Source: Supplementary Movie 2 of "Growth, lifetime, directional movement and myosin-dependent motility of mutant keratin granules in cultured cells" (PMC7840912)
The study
The authors film human MCF-7 breast cancer cells producing EYFP-tagged keratin 14 with the skin-blistering mutation R125C, which forms cytoplasmic granules, and develop automated tracking to measure single granules.

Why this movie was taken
It shows the analysis steps on one untreated cell. White is EYFP-keratin, a projection of 5 confocal planes. The nuclear region is in the centre. Quadrants: A, original; B, detected spots (magenta circles) and tracks (yellow lines); C, tracks coloured by number of merges (0 to 16); D, tracks coloured by speed (0.1 to 0.3; printed as µm/s, although the paper's text uses µm/min). Tracks show only the last ten frames; very short-lived detections get no track. The bottom strip magnifies one region in the same four views. Scale bars 5 µm. Frames are 20 s apart; the clock reads 00:00 to 29:40, but 270 frames make about 90 min, so it probably restarts at 60 min.

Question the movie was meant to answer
Where are granules found, how do their position, size and brightness change, and do they meet one another?

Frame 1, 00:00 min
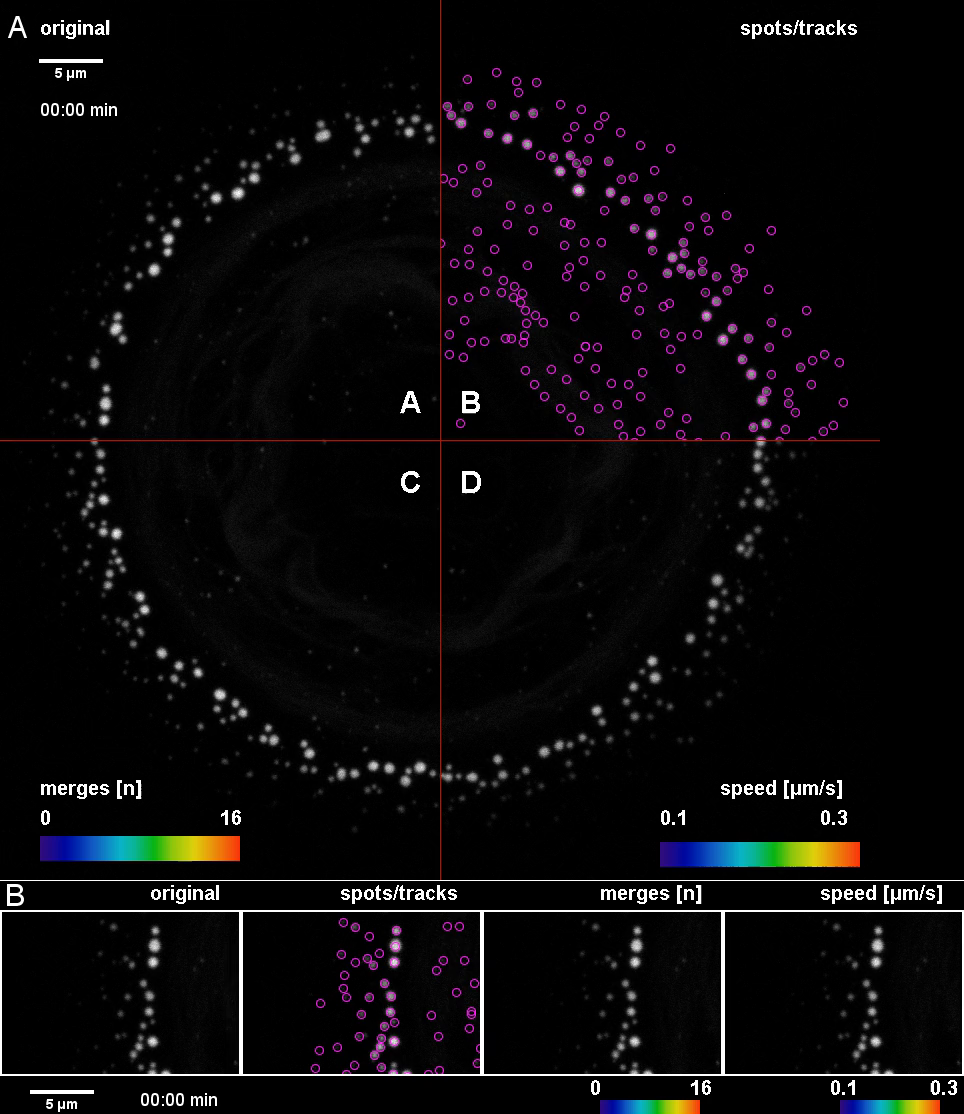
The system is the keratin cytoskeleton of one MCF-7 epithelial cell, seen through EYFP-keratin 14 carrying R125C. Keratins normally pair as type I/type II heterodimers (here probably with the cell's own keratin 8) and assemble into filaments. In other epithelial cells, precursors form near the cell edge, move inward with actin flow, elongate and join the network, while subunits released by disassembly are recycled. R125C lies at the start of the rod domain, where it disturbs elongation, so keratin collects in granules. Tracking will test where these appear, how they travel and grow, and whether they fuse.

The cell already holds a sharply zoned granule population. Small, dim granules scatter through the outermost cytoplasm, while the largest and brightest, roughly 1 µm across, line up in a ring just inside them. This gradient fits granules forming peripherally and growing as they move inward, but one frame cannot show motion. Inside the ring the signal drops abruptly, so granules may dissolve there, though some could lie outside the imaged planes. Faint, curving bands surround the nuclear region, probably residual filamentous keratin. Detection also marks many barely visible inner spots, some perhaps background. No tracks exist yet, so merging and speed remain unmeasured.

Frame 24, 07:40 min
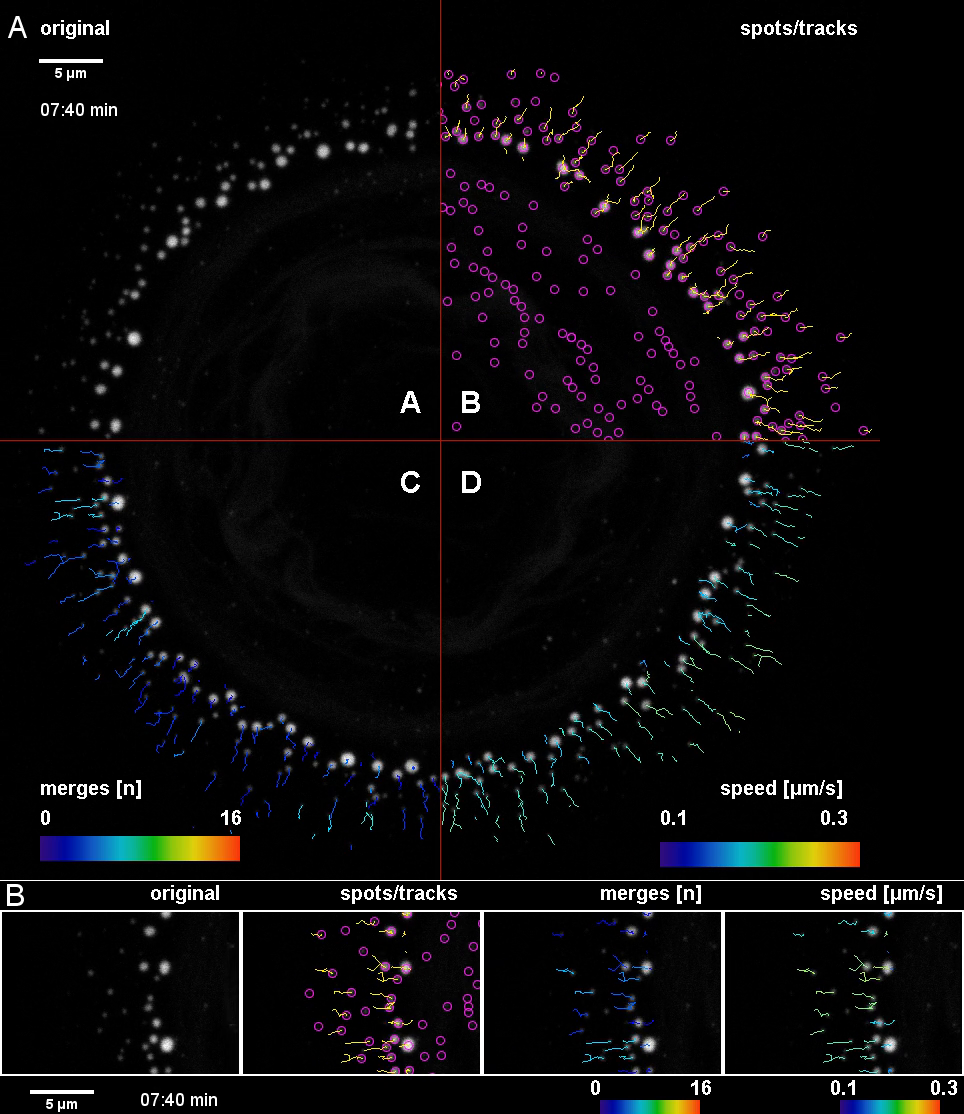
The cell is running an inward conveyor of mutant keratin. Nearly every granule outside the ring leaves a radial track pointing toward the nucleus, typically about 1.3 µm over the last ten frames (roughly 0.4 µm/min, so the printed µm/s cannot be right; the scale fits µm per 20 s frame better). At that pace the outermost granules have moved about 3 µm and should have left the rim empty, yet small, dim ones still populate it, so the periphery is probably nucleating replacements. Actin retrograde flow is the likely carrier, though actin is not labelled; in keratinocytes with a related K14 mutation, blocking actin assembly almost stops such inward movement (PMC7177522).

Ring granules move at only about 0.25 µm/min, and the ring as a whole has contracted by well under 1 µm. Arrivals therefore catch up and crowd. Neighbouring granules give way to fewer, larger ones, supporting fusion, although subunit addition may contribute. Small outer granules already carry merge colours, which probably count each track's later fusions.

The ring does not overfill or spread inward, which suggests loss by dissolution. Inner detections still form no lasting tracks, favouring background or very short-lived particles.

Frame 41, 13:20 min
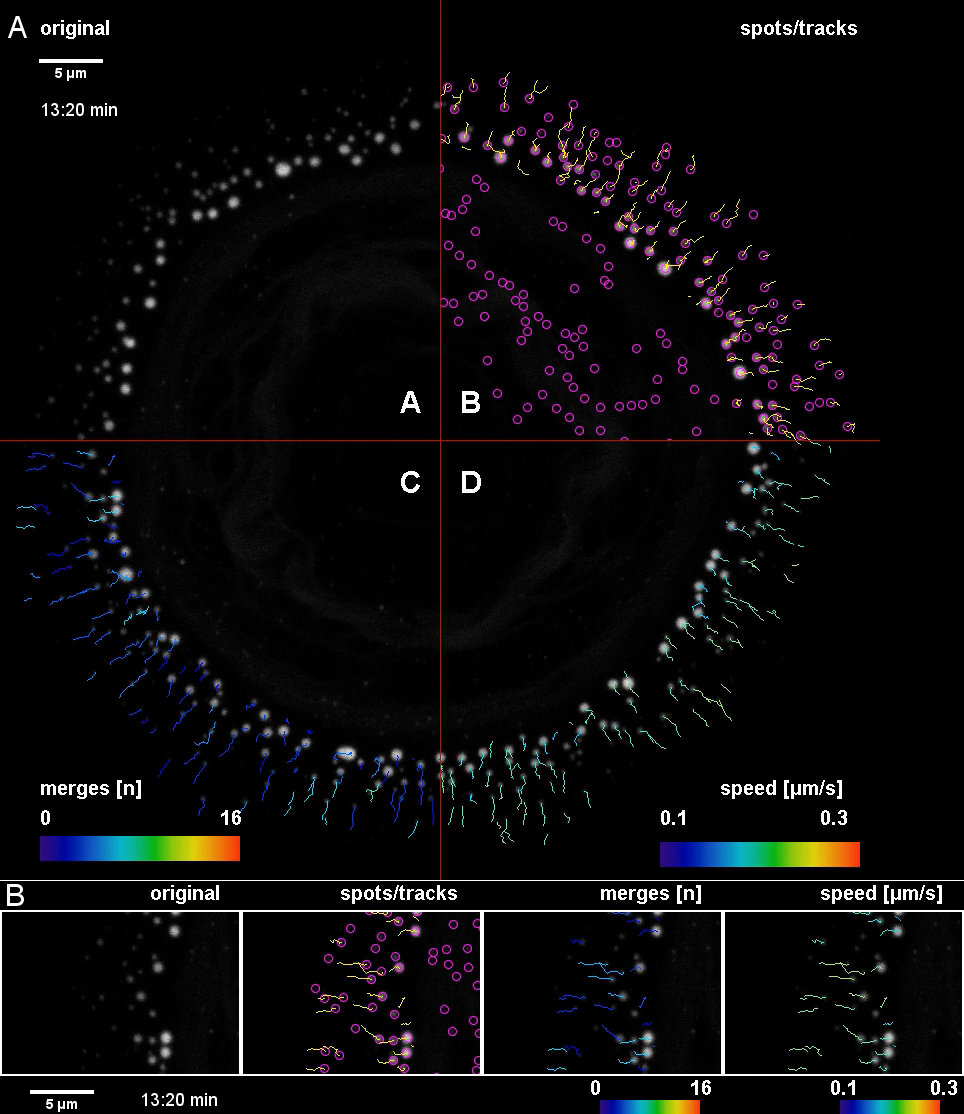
The cell now looks close to a steady state in which individual granules turn over while the zoned pattern persists. Outer granules still track inward at about 0.4 µm/min, enough to cross more than 2 µm in this interval, yet the ring has shifted by no more than about 0.5 µm and dim granules still fill the periphery. This strengthens the case for continued nucleation there.

Ring granules both grow and disappear. In the spots/tracks quadrant, two touching bright granules become one around clock 11 min, probably by fusion, and the larger product persists. Elsewhere an elongated bright granule may be another pair still merging. Meanwhile, several of the brightest earlier granules have faded or vanished, with no equally bright granule appearing farther inward. That favours dissolution at the ring and probably subunit recycling, although leaving the imaged planes would look similar.

The perinuclear bands have not visibly thickened, so there is no sign that granule keratin joins them. Inner detections cluster partly along these bands, so some probably reflect filament texture rather than granules.

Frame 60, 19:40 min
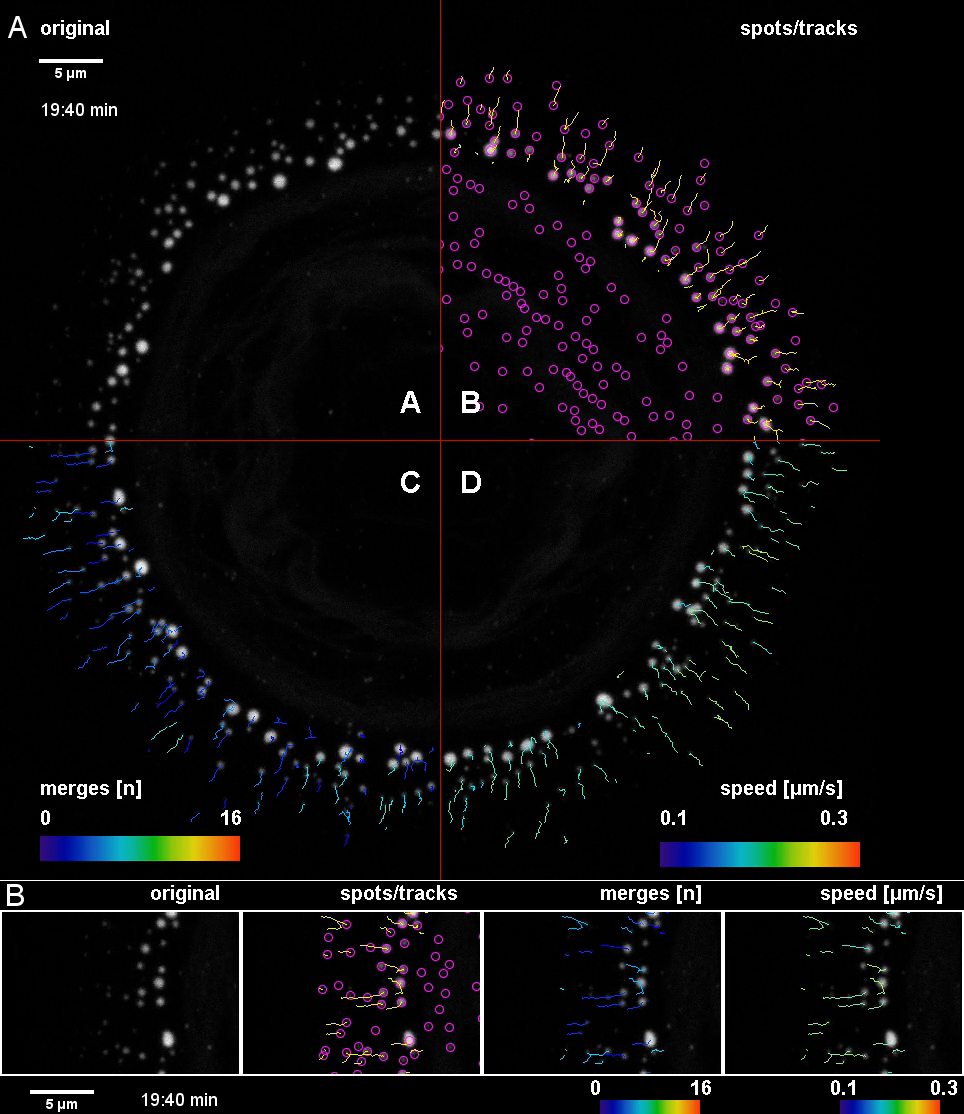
Ring granules are going through the late part of their life, merging, stalling and then fading, while the periphery keeps resupplying them. In the magnified region, four neighbouring granules become two by about 15 min and one by about 16:20, which rounds up by 17 min. Their summed fluorescence stays almost constant across these joins, so the keratin is pooled, the clearest fusion so far. The product then dims within about 2 min to a faint remnant. Just upstream, another bright granule takes in a small neighbour at about 19:20 and is still elongated now.

Size does not protect granules from loss elsewhere either. In the spots/tracks quadrant, one of the brightest dims within a few minutes almost where it sat, while another creeps inward by roughly 1 µm, nearly stops, and then shrinks. Fading in place favours disassembly over transport deeper into the cell, although drift out of the imaged planes remains possible. In keratinocytes with a related K14 mutation, particles also form at the periphery, enlarge and disappear within minutes (PMC7177522). Subunits released here probably feed the dim granules still streaming inward.

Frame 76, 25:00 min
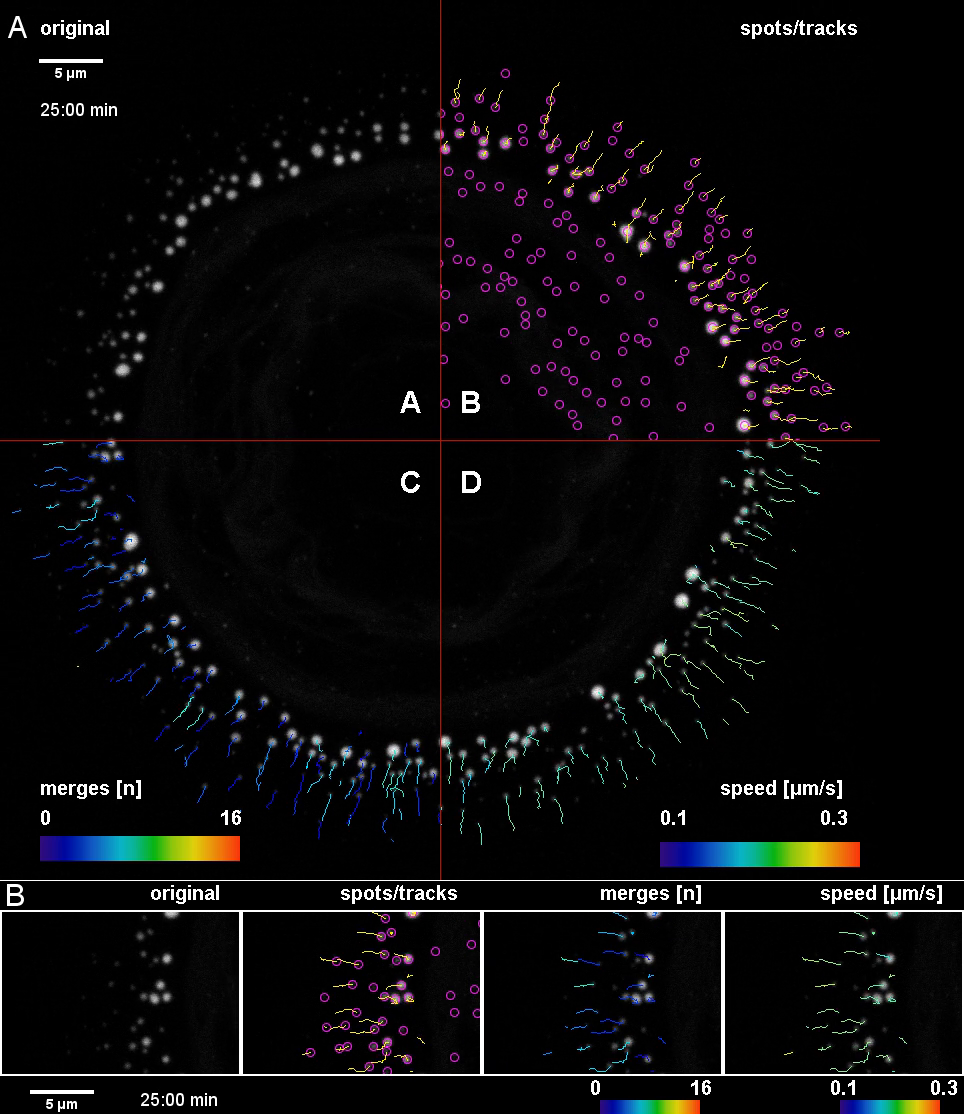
Growth by fusion and loss by disassembly are now running side by side at the ring, so a merger buys a granule only minutes. In the magnified region, the granule that was elongated at 19:40 rounds up within a minute, dims from about 22 min and is gone by about 24 min, and only smaller, dimmer granules remain around its old position.

In the spots/tracks quadrant, two bright neighbours touch and become one large, round granule by about 22 min, and it is still bright. Farther along the ring, a cluster of closely packed granules is reduced to two larger ones, again probably by merging. Between these sites, a bright granule dims gradually, moves only about 0.5 µm inward, and now leaves a track with no granule at its end. This gradual fading almost in place again favours disassembly, though escape from the imaged planes is not excluded.

Dim outer granules keep streaming inward at roughly the same pace, replacing the losses, so turnover at the ring looks asynchronous, granule by granule, rather than a cell-wide wave.

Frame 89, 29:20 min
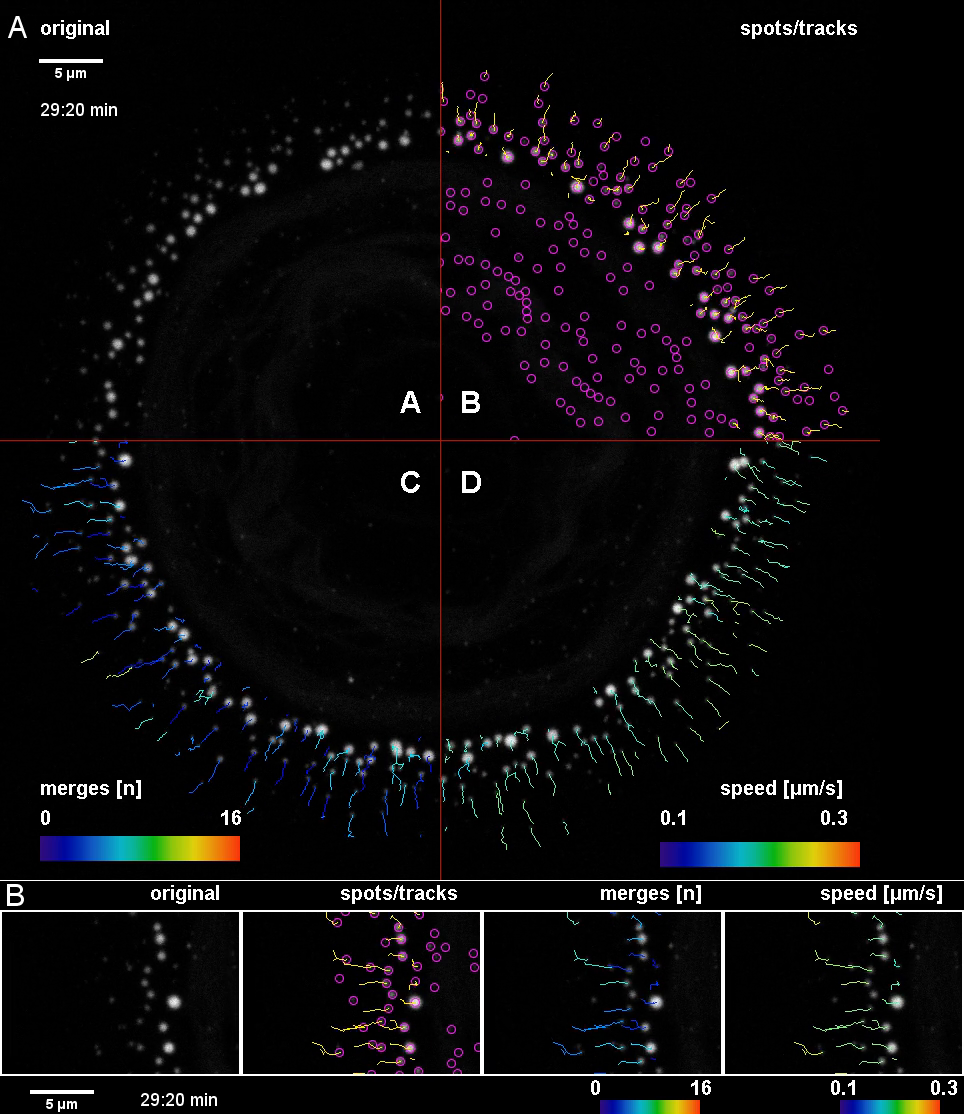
The ring renews itself by replacing its largest granules in place. In the magnified region, where an earlier fusion product had faded, closely packed granules end as two bodies with opposite fates. Two bright neighbours join at about 25:40, but their product dims while creeping inward. The body beside it, slightly upstream, takes in small neighbours by about 26 min, becomes the large, round granule by 27 min and remains bright now.

Loss continues alongside. The large, round granule in the spots/tracks quadrant, probably the product of the 22 min fusion, shrinks steadily and is almost gone, having barely moved, so it lasted only about 7 min. Several bright granules in the speed quadrant also dim after moving only about 0.5 µm. Elsewhere in that quadrant, two granules have just come into contact and may be starting to fuse.

Fusion therefore concentrates keratin without protecting it; probably, disassembly dominates once a granule reaches the ring. Outer granules still stream inward, so supply roughly balances loss, though recycling of subunits to the periphery is inferred, not seen.

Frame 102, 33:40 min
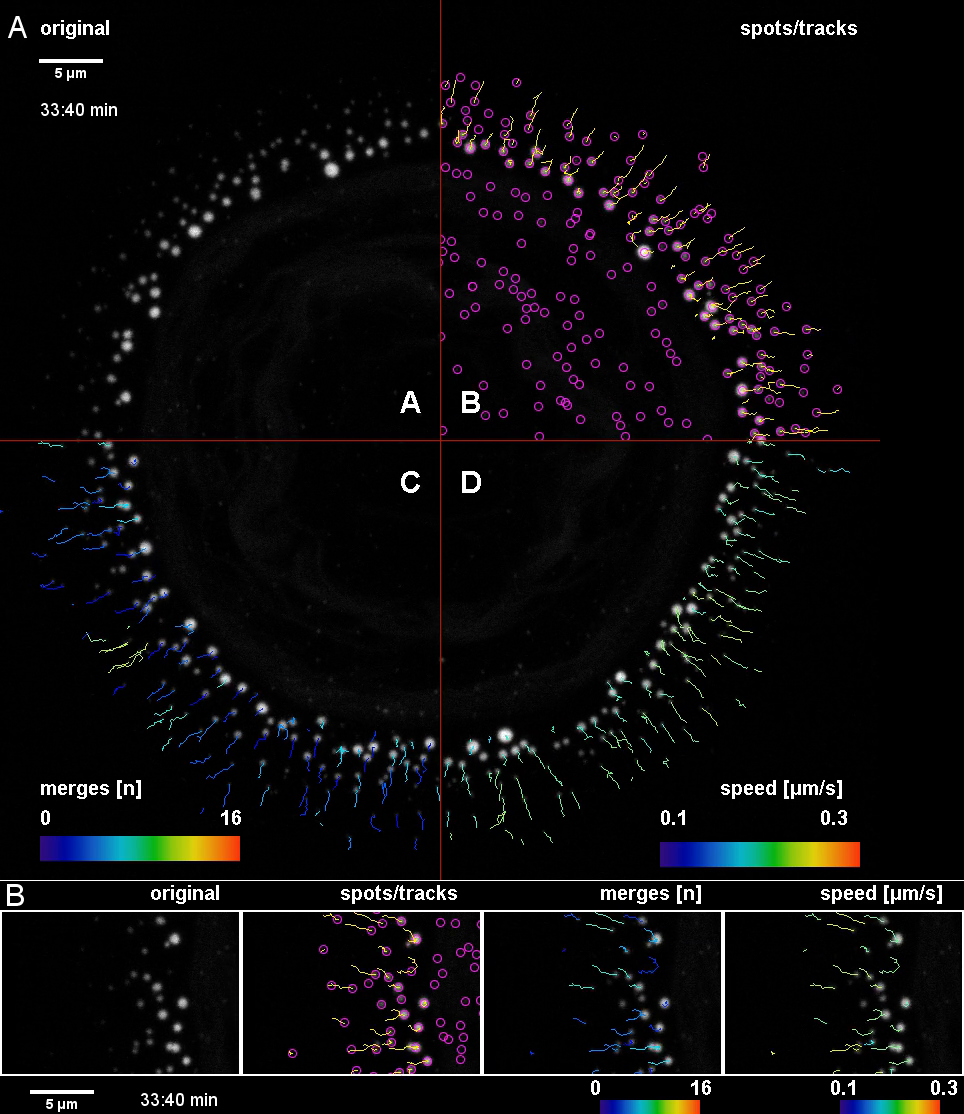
Paired granules at the ring keep fusing, while older products lose keratin at different rates. The two touching granules noted in the speed quadrant had become one large body by 30 min, confirming the suspected fusion, and it has since dimmed. In the spots/tracks quadrant, two bright neighbours draw together and are a single large granule by about 31 min, still bright now. A pair in the unannotated quadrant passes through an elongated stage before rounding up, as expected if the granule material can rearrange after contact.

Loss is again local. In the magnified region, the large granule from 27 min has shrunk to an ordinary-sized granule after creeping inward by under 1 µm. Two other bright granules in the spots/tracks quadrant fade within a few minutes of each other, yet their neighbours persist. Disassembly therefore probably depends on each granule's immediate surroundings or age, though leaving the imaged planes is still possible. Peripheral granules continue streaming inward and are crowding into new clusters at the ring.

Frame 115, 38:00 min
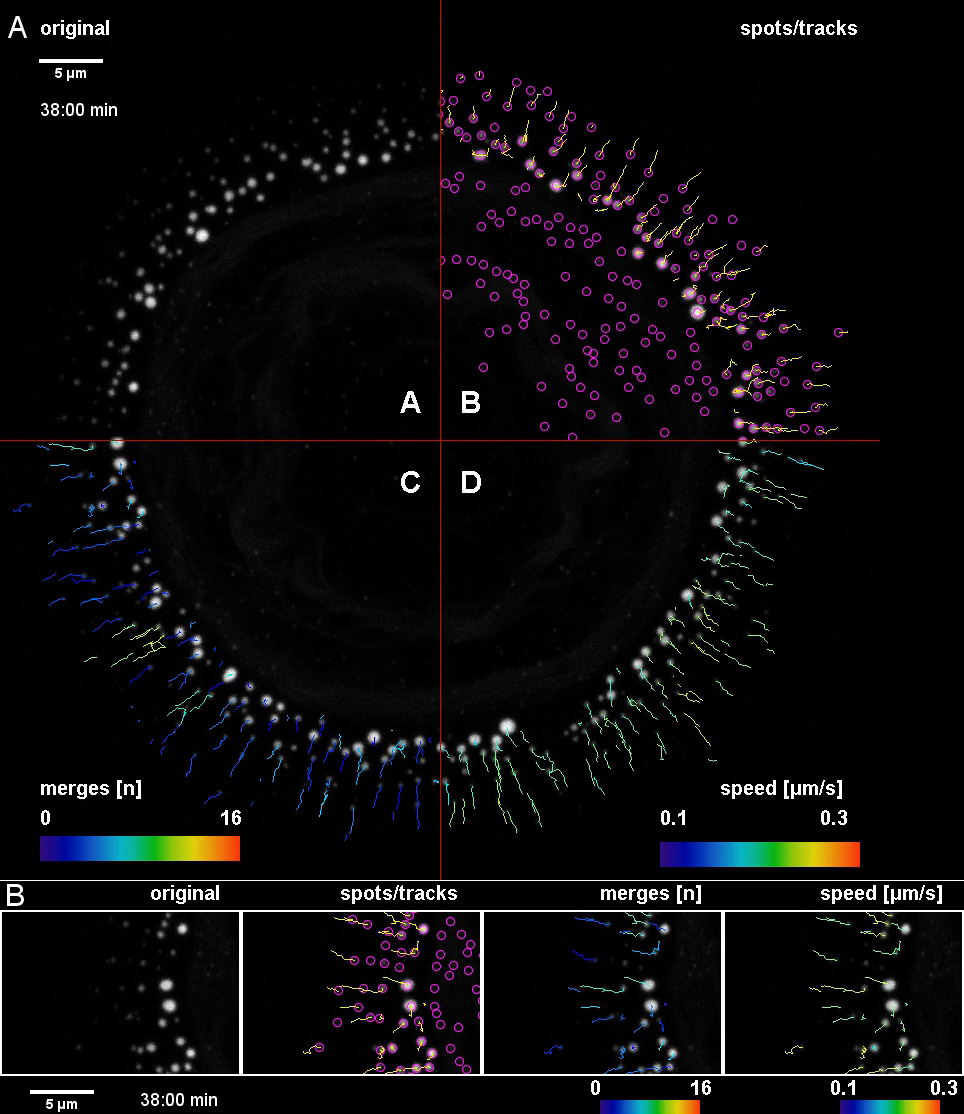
Granules at the ring are being replaced just upstream of where their predecessors fade, which helps explain why the ring keeps its position although its members creep inward. In the magnified region, the previous front granule disappears while smaller incoming ones draw together. Two large granules now sit side by side about 1 µm farther out, probably built by fusion of those arrivals.

In the spots/tracks quadrant, two touching granules become one by about 34 min, and the round product stays bright. Nearby, the product of the 31 min fusion dims from about 36 min to an ordinary granule while moving only about 0.5 µm, a lifetime of roughly 7 min like that of the 22 min product. Yet a large granule in the speed quadrant stays bright throughout, creeping inward by under 1 µm. Disassembly is therefore probably not set by size or position alone. Peripheral granules still stream inward at an unchanged pace, so supply continues.

